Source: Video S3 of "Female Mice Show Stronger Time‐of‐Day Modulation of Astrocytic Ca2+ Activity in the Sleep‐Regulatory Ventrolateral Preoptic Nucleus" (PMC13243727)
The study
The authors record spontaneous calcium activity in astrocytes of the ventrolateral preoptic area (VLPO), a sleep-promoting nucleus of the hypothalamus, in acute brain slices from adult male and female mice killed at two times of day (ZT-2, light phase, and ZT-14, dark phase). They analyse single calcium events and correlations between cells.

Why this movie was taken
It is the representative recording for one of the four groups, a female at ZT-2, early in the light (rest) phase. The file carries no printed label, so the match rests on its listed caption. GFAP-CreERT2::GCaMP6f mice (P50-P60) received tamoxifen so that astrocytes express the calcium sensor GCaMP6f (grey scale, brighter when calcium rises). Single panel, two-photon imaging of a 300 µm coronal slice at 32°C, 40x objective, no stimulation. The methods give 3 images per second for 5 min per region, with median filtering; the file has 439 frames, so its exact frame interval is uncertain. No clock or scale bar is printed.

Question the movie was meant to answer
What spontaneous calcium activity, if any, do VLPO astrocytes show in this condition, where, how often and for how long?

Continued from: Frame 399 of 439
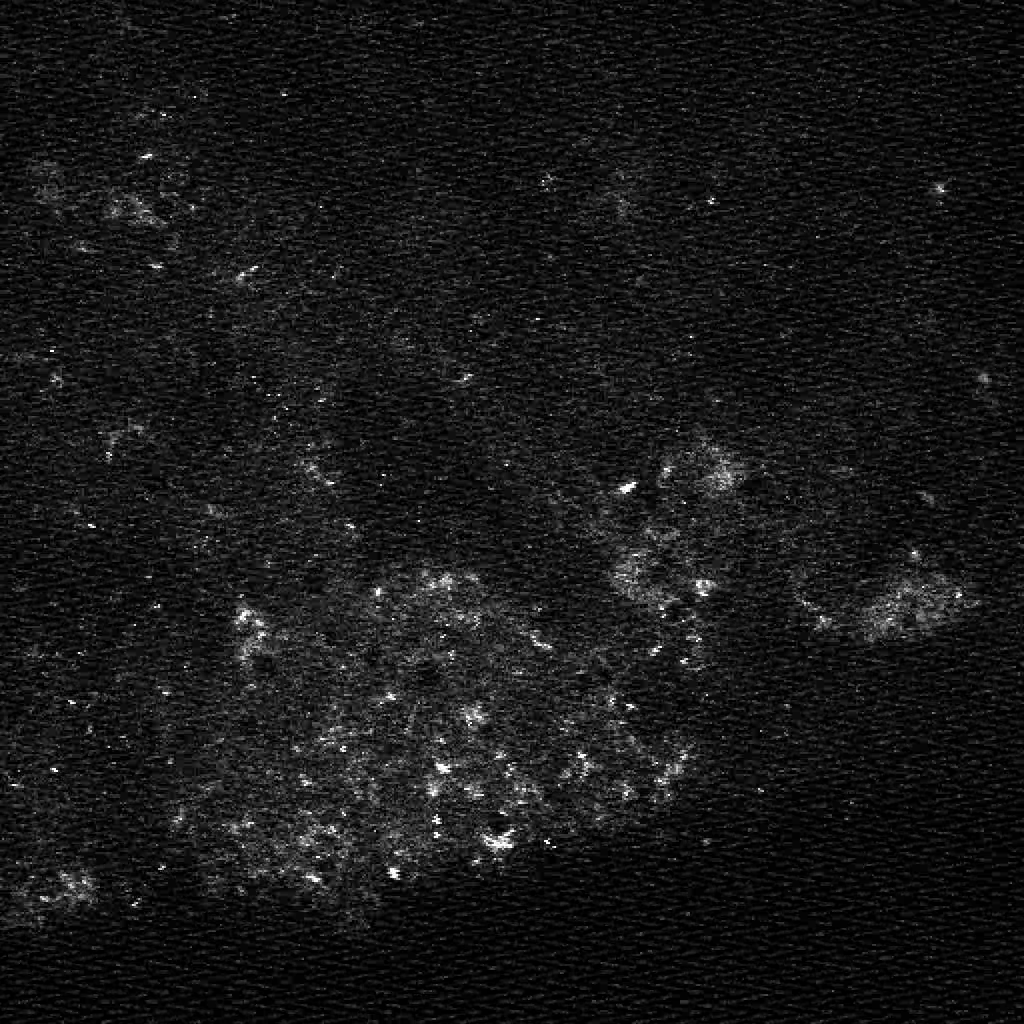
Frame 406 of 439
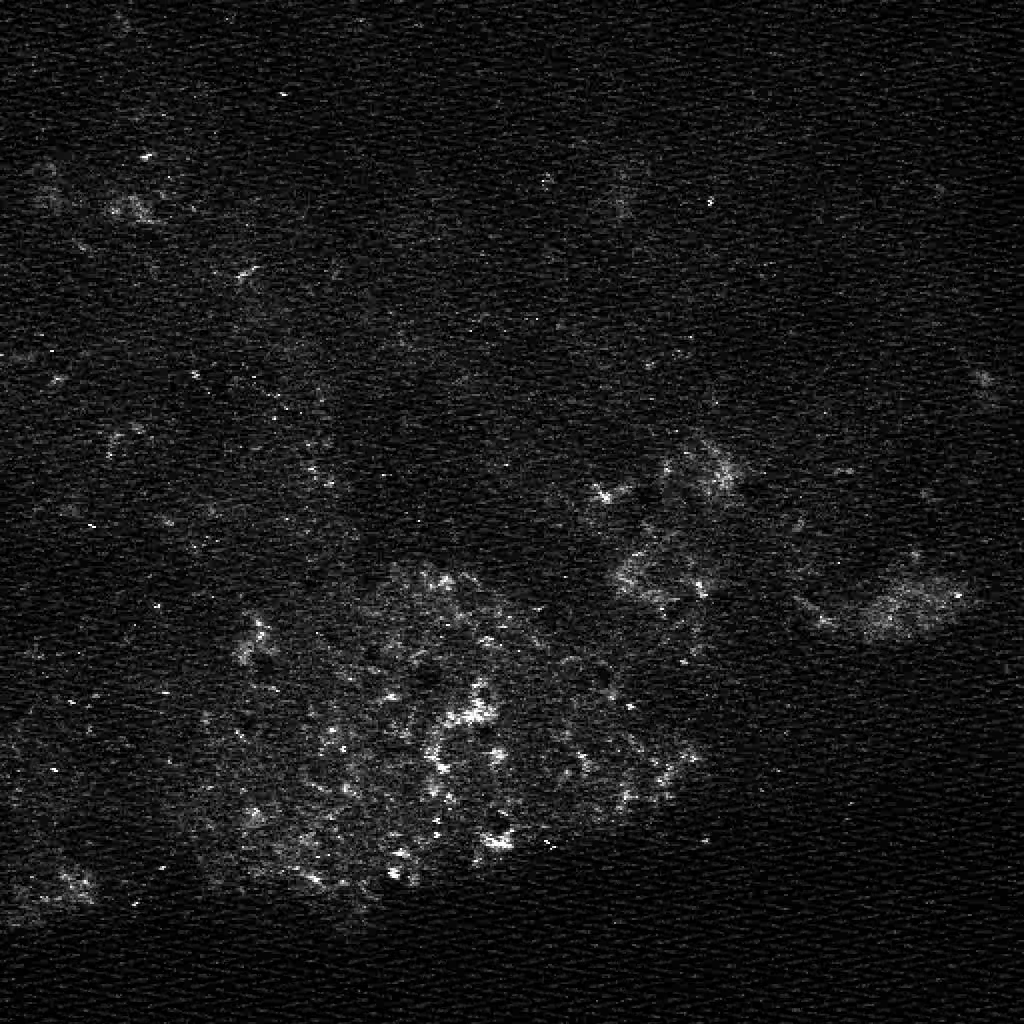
The patch above the constant spot now starts the clearest spreading event so far, probably calcium release recruiting neighbouring IP3 receptors along one astrocyte branch. The patch grows and intensifies over the first 1–3 s. Signal then extends from the patch's side and turns down, filling a nearly continuous arc that reaches the constant spot about 1–2 s later. My last note found no lit path between them; that path now lights, so they probably belong to one process. This event runs toward the spot, whereas the oblique branch had lit away from it, so the spot is not always where release starts. Staggered local calcium entry remains possible.

A separate spot inside the arc lights late, with no visible link to it. The compact site above the ring-shaped territory gains a second focus to one side, which remains as the original fades. The thin process beside the upper cloudy patch relights along its length, then goes dark. The remote site has also faded, while the oval territory stays steady: the spread is local, not a network wave. The middle process, a short way off, does not take part.

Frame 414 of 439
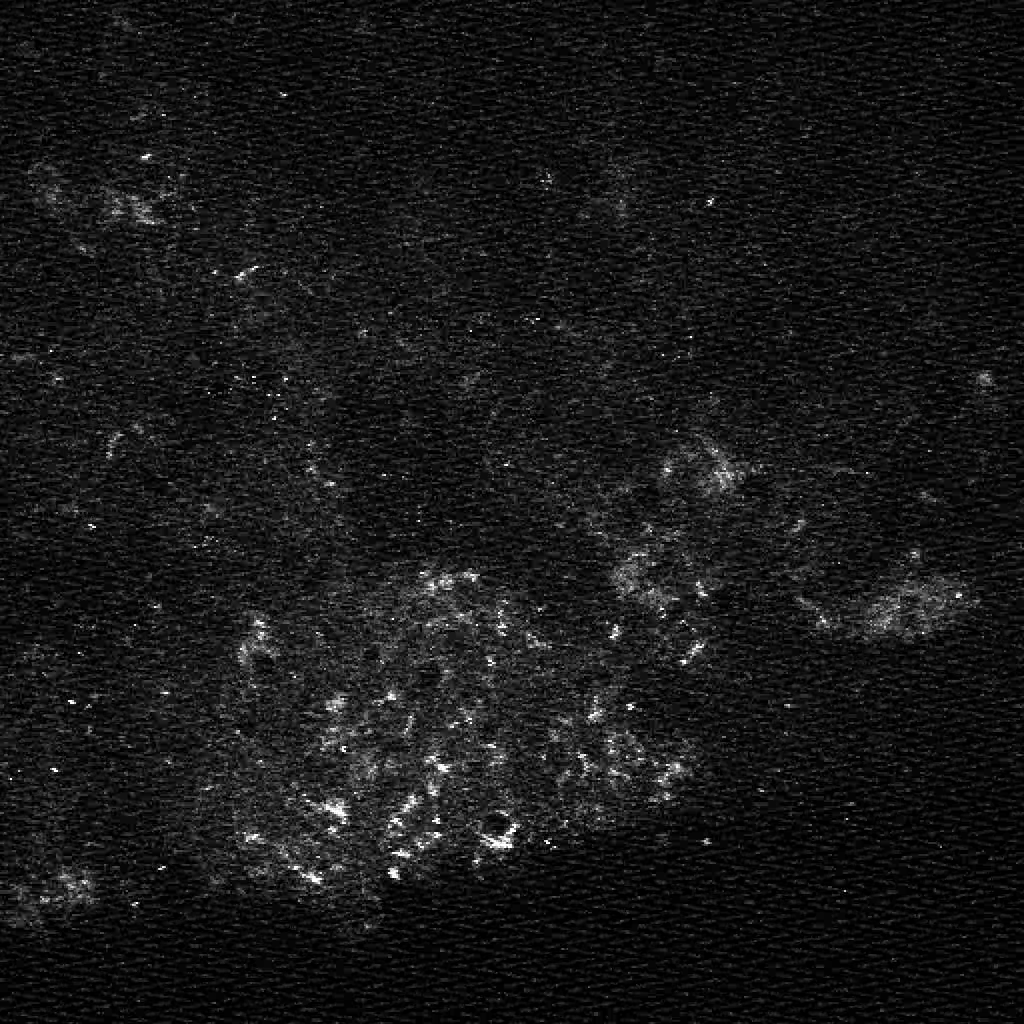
The branch at the constant spot hands its calcium signal from one part to another. The arc and the patch at its far end stay lit for about 1–2 s. The patch and upper arc then fade within the next 1–2 s, while signal remains at the constant spot and, about 3–5 s after the arc reached it, fills an oblique, patchy stretch beyond it toward the tissue edge. Release probably recruited IP3 receptors further along the branch as pumping cleared the part that fired first. Gaps in the stretch mean that adjoining microdomains firing in turn remain possible.

Spots also light briefly between the upper patch and the thin process beside the upper cloudy patch, relighting that process before most fade. They appear without a clear front, so a link is only suggested.

The second focus above the ring-shaped territory fades out, while a short process at that territory's lower border lights late. A patch near the lower tissue edge switches on and persists, and signal encloses more of the round dark gap, which also looks sharper. The oval territory stays steady.

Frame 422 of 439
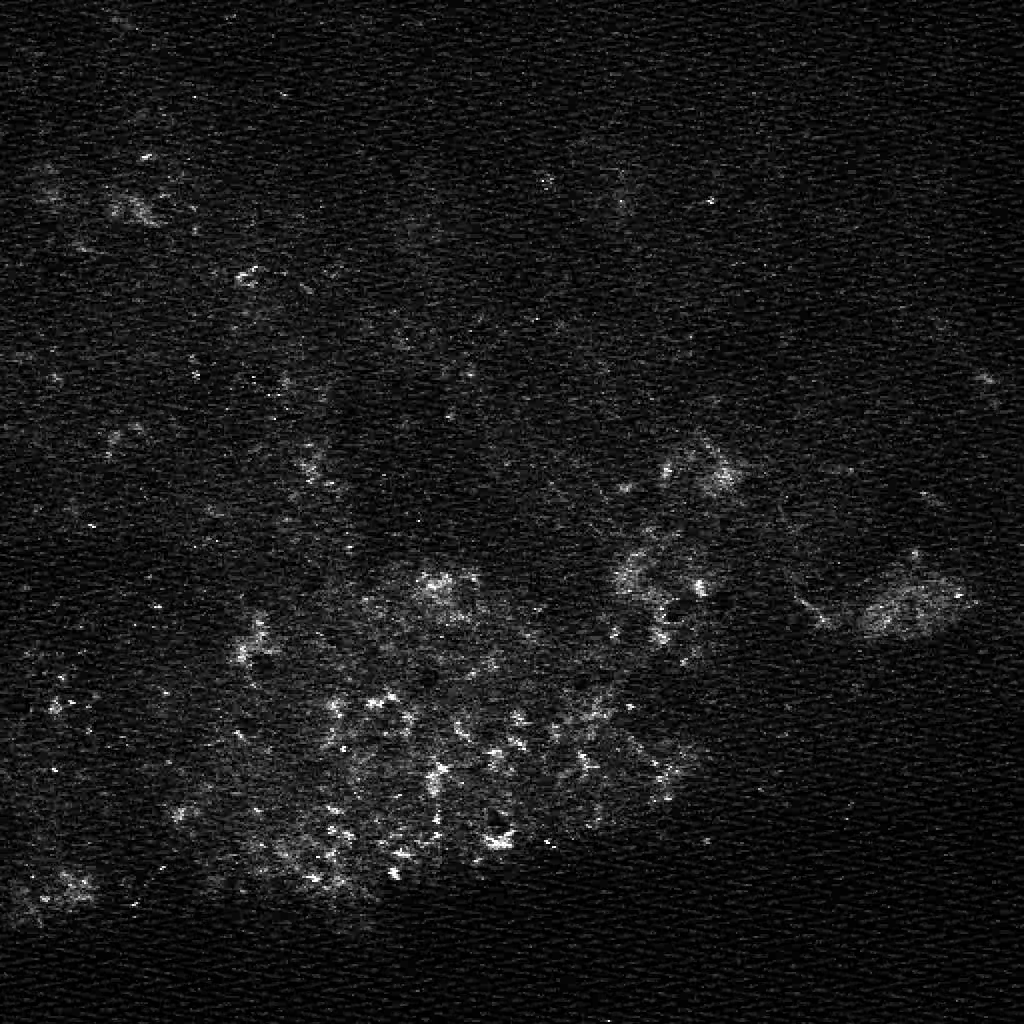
The branch at the constant spot clears calcium from the oblique stretch it had just recruited, so the spread ends without travelling farther. That stretch is strong at first and breaks up within about 1–4 s, while a short segment at the constant spot stays active. Pumping may have overtaken release in the branch, with local release or entry continuing near the spot.

The middle process fires again after being quiet for several intervals. Its stretch beside its own persistent spot strengthens over about 1–3 s, peaks, then weakens but remains lit, and a short arm on the other side of that spot, pointing toward the constant spot, brightens with it. No lit path joins the arm to the constant spot, so spread from the arc into this process is only possible. Small patches on the constant spot's other side light in the last 1–2 s, probably as separate microdomains.

The strong patch near the lower tissue edge and the thin process beside the upper cloudy patch fade early. In the ring-shaped territory, a patch beside a dark gap lights late as its lower-border process dims, and its spot is active too. Remote sites also switch on, while the oval territory stays steady.

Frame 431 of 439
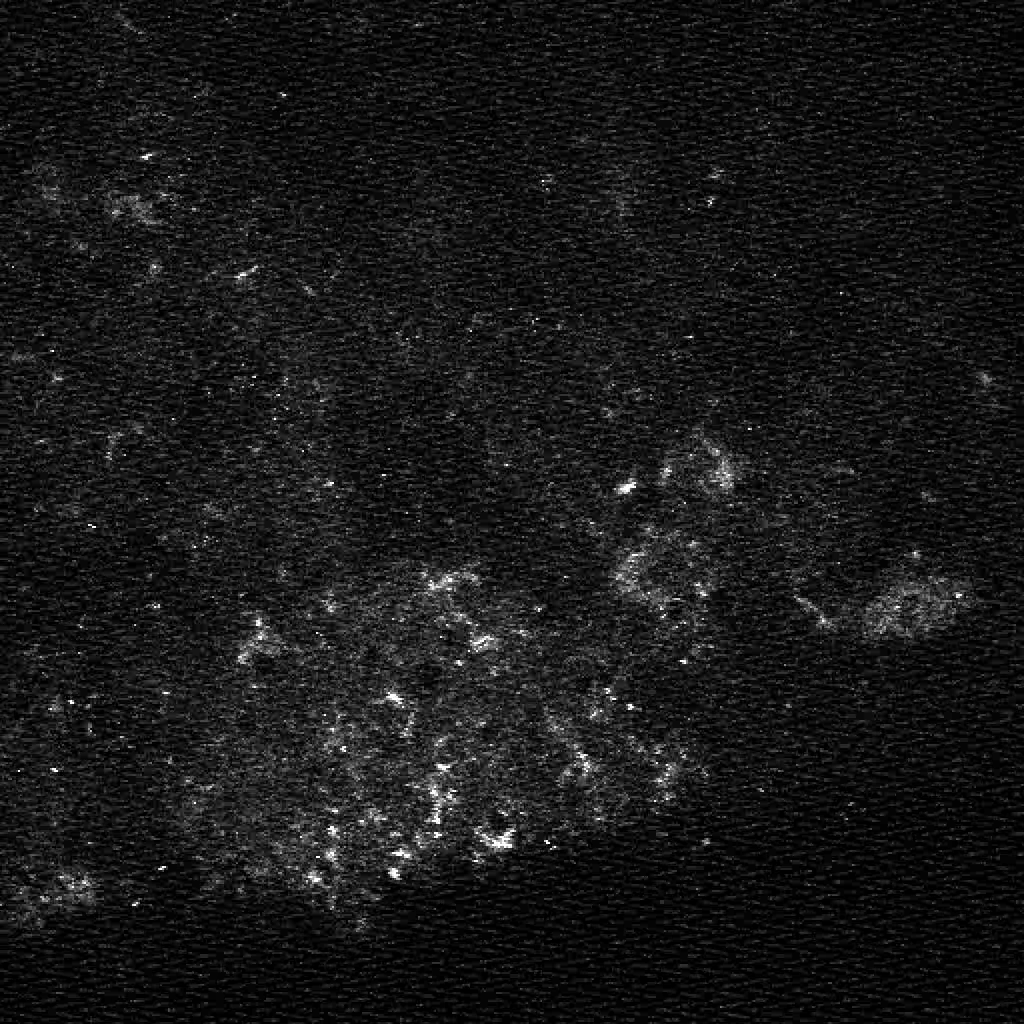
The process at the constant spot clears calcium and then fires again, while microdomains around it finish on their own schedules. Its segment at that spot shrinks to a thin strand over about 2–4 s, then broadens and brightens patchily toward the tissue edge within the last 1–2 s. Pumping followed by renewed release along this branch would explain that, though calcium entry remains possible. The middle process falls back to its own spot, and the arm pointing from it toward the constant spot dims and partly recovers; the arc and the gap between the two do not clearly relight.

The small patches on the constant spot's other side last only about 2–3 s. Nearby, a small looped patch flares midway and fades, and an adjacent oblique process is lit along more of its length at the end.

In the ring-shaped territory, the late patch and lower-border process fade just as a compact site above it brightens and stays up for at least 2–4 s. A new patch lights below the upper cloudy patch. The oval territory stays steady, and no wave links these sites.

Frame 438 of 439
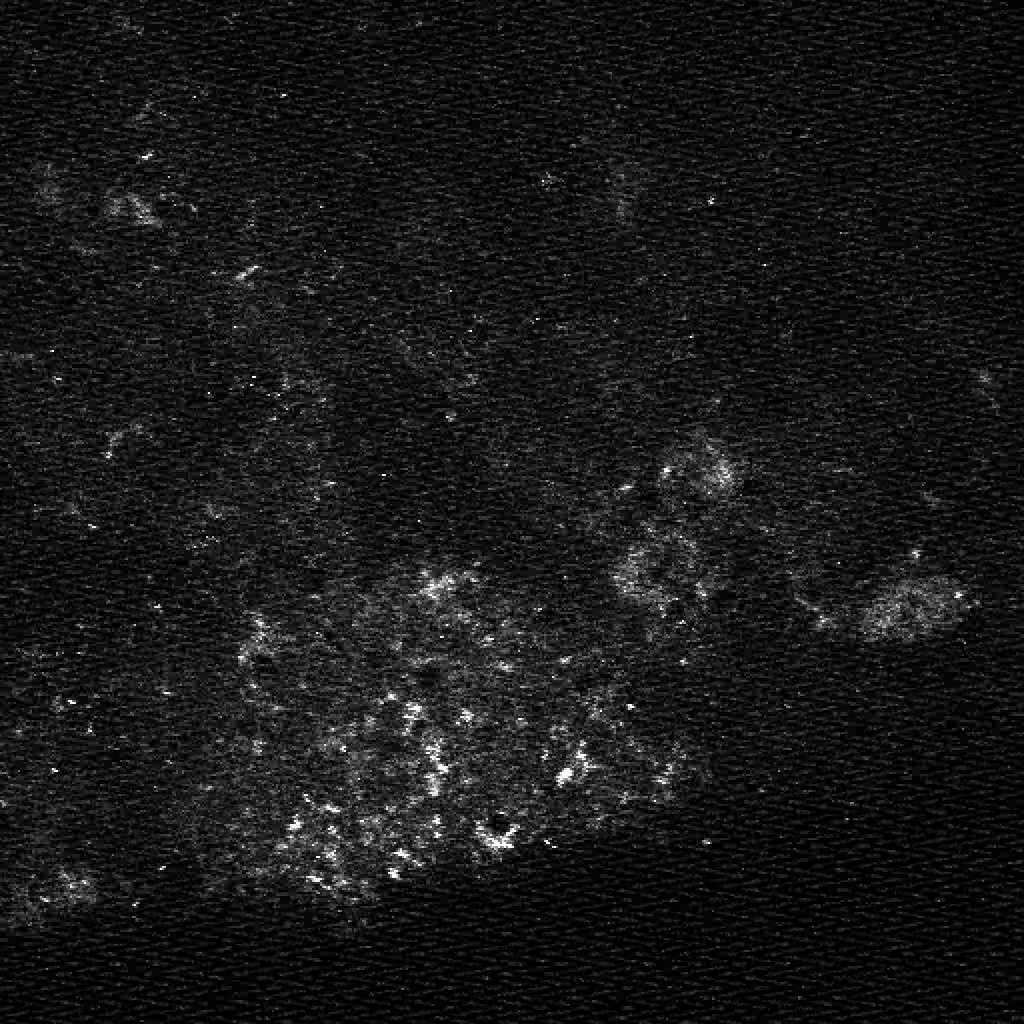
The process at the constant spot stays active for most of this 2–5 s interval, and calcium now rises in the ground between it and the middle process. The middle process fades at its far end within about 1 s. Its arm pointing toward the constant spot then strengthens, and a segment just above the constant spot roughly doubles over the same 1–3 s, leaving only small gaps between them. Release may have recruited IP3 receptors along one branch that joins these two sites, though adjoining microdomains firing in turn would look similar.

At the end of the oblique process, signal appears on both sides of a small dark gap, then one side becomes an intense compact site within about 1 s and stays up. This is the strong compact site that flared once about 37–75 s ago, so even rarely active sites repeat. The patch below the upper cloudy patch and the compact site above the ring-shaped territory fade, while new spots light near the lower tissue edge.

Across the recording, these astrocytes show recurrent spontaneous events lasting seconds, mostly in microdomains and occasionally spreading along a branch. No network-wide wave is visible, and the oval territory's constancy still favours steady GCaMP6f expression.

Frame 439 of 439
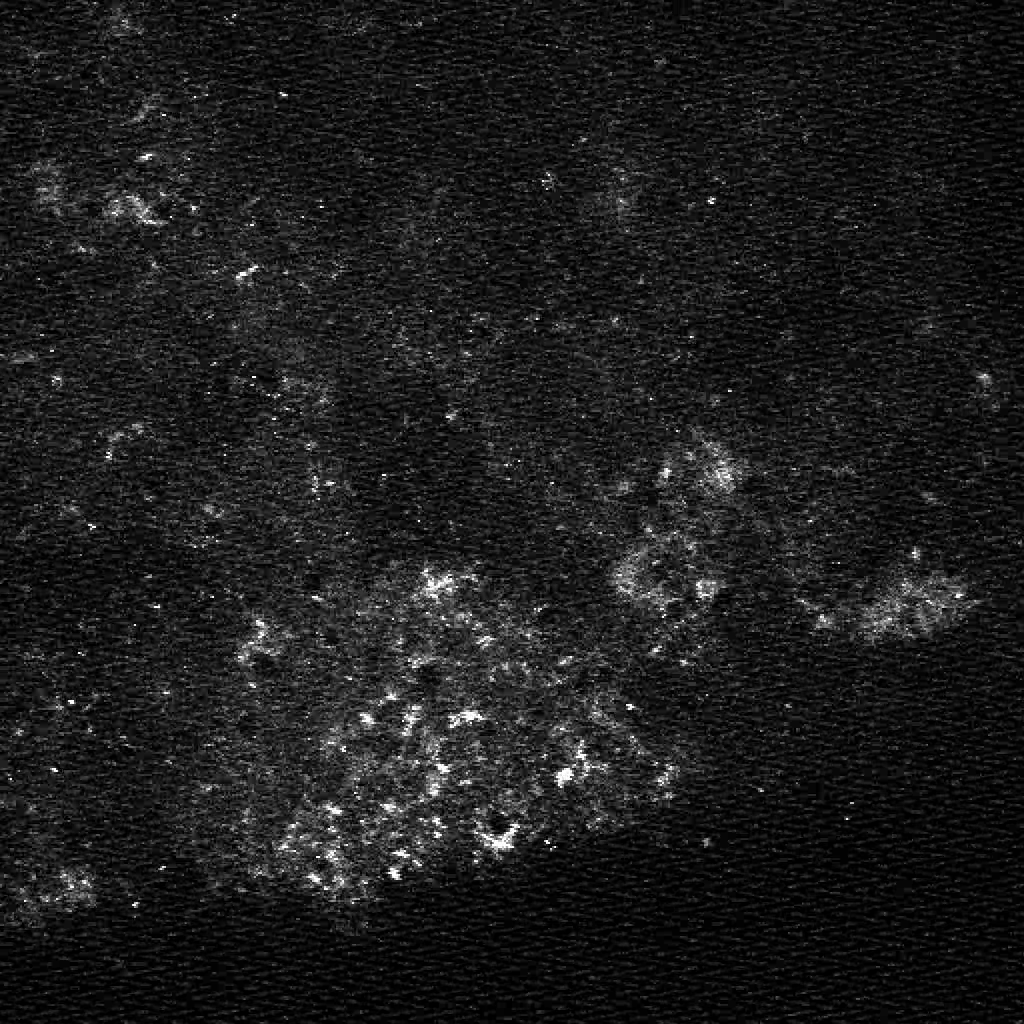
Small sites on either side of the middle process's arm appear to gain calcium in this last step, probably under a second. The patch from which the earlier arc had started becomes a brighter, elongated patch, while the middle process's own stretch beside its persistent spot nearly doubles. Local release from the endoplasmic reticulum, or calcium entry, could raise calcium this fast. The process at the constant spot loses signal from its upper stretch but keeps it nearer that spot, so it does not rise with them. No lit path clearly joins these sites.

The spot on the ring-shaped territory also strengthens by about half. Much of the tissue brightens together, with the steady oval territory and cloudy patches up by about 15–25%, so a recording fluctuation exaggerates these rises. The three local gains are larger than that shared change and are probably real, but no later frame can confirm them as events. The intense compact site beside the oblique process and the crescent around the round dark gap persist. The ending still fits local signalling at separate sites, with no network wave.

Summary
VLPO astrocytes raised calcium spontaneously, mostly in small parts of their processes, without recruiting the network. At no time was more than about 2% of the tissue area active together. Release from the endoplasmic reticulum followed by pumping is a likely mechanism, but entry across the plasma membrane, a recognised route for astrocyte microdomain events (PMC8533159), was not excluded. With an uncertain frame interval, the movie spans about 146–300 s.

Two neighbouring sites dominated in turn. A middle process, bright as a thick stub in frame 1, fired repeatedly until about frame 350, then fell quiet until about frame 420. From about frame 357 the most active site was a different process at the constant compact spot. The clearest spread ran there around frames 400–414 (133–283 s): an arc from a patch above filled to the constant spot within about 2–3 s, and a stretch beyond it lit about 3–5 s later. At the end, the ground between the two processes lit with only small gaps, so they may belong to one cell. Several cloudy territories, notably the oval one, stayed nearly steady.

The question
Spontaneous activity is clear: compare frames 1, 115, 357, 406 and 439. About three quarters of detected events lay in the large patchy territory by the ventral edge, the rest at scattered sites. Events at the followed sites typically lasted about 2–4 s at half height, most between 1.5 and 8 s, with a few sustained ones of 10–30 s. The middle process peaked again after irregular gaps, often 6–25 s. The spot on the ring-shaped territory was the most regular site: it fired about 13 times, usually 26–45 frames (9–31 s) apart. I saw no network wave. Rates in absolute time remain uncertain because the frame interval is unknown. Somata, processes and cell borders cannot be separated reliably, and one recording cannot show sex or time-of-day effects.

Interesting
1. Activity built up. By a fixed threshold above a local baseline, event onsets roughly doubled and active area roughly tripled from the first to the last quarter, and sites silent for the first half, such as the one above the ring-shaped territory, became repeating. The steady territories gained only a few per cent and sideways drift was negligible, so brightening alone is an unlikely cause. The male light-phase recording also rose and the female dark-phase one did not, so this is not a fixed effect of the set-up; accumulating neuromodulators, slow recovery of the slice or laser exposure remain possible. Confidence is moderate. Longer recordings at several laser powers, with a calcium-insensitive reference dye, would test it.

2. Signal ran away from the constant spot around frames 392–397, then toward it by 405. One branch may have several initiation sites. Confidence is moderate, because gaps allow separate microdomains. Faster volumetric imaging, a membrane label, and IP3R2 knockout or removal of external calcium would separate spread from staggered entry.

3. The ring-shaped territory's spot did not fire in step with the middle process, but tended to peak 6–7 frames (2–5 s) after it, in both halves of the movie and more than shifted traces or almost all other active sites. It kept firing when that process was silent, so the process is not its driver. A delayed shared input is possible; confidence is low from one pair in one slice. Repeating the test across slices, with gap junctions or neuronal firing blocked, would tell.

4. The oval territory stays nearly steady while others flare. It may be a quiet astrocyte with strong GCaMP6f, or one with steadily high calcium. I am fairly sure of the steadiness within this plane, unsure of the cause. An agonist such as ATP, a co-expressed reference fluorophore and calibrated calcium imaging would tell.

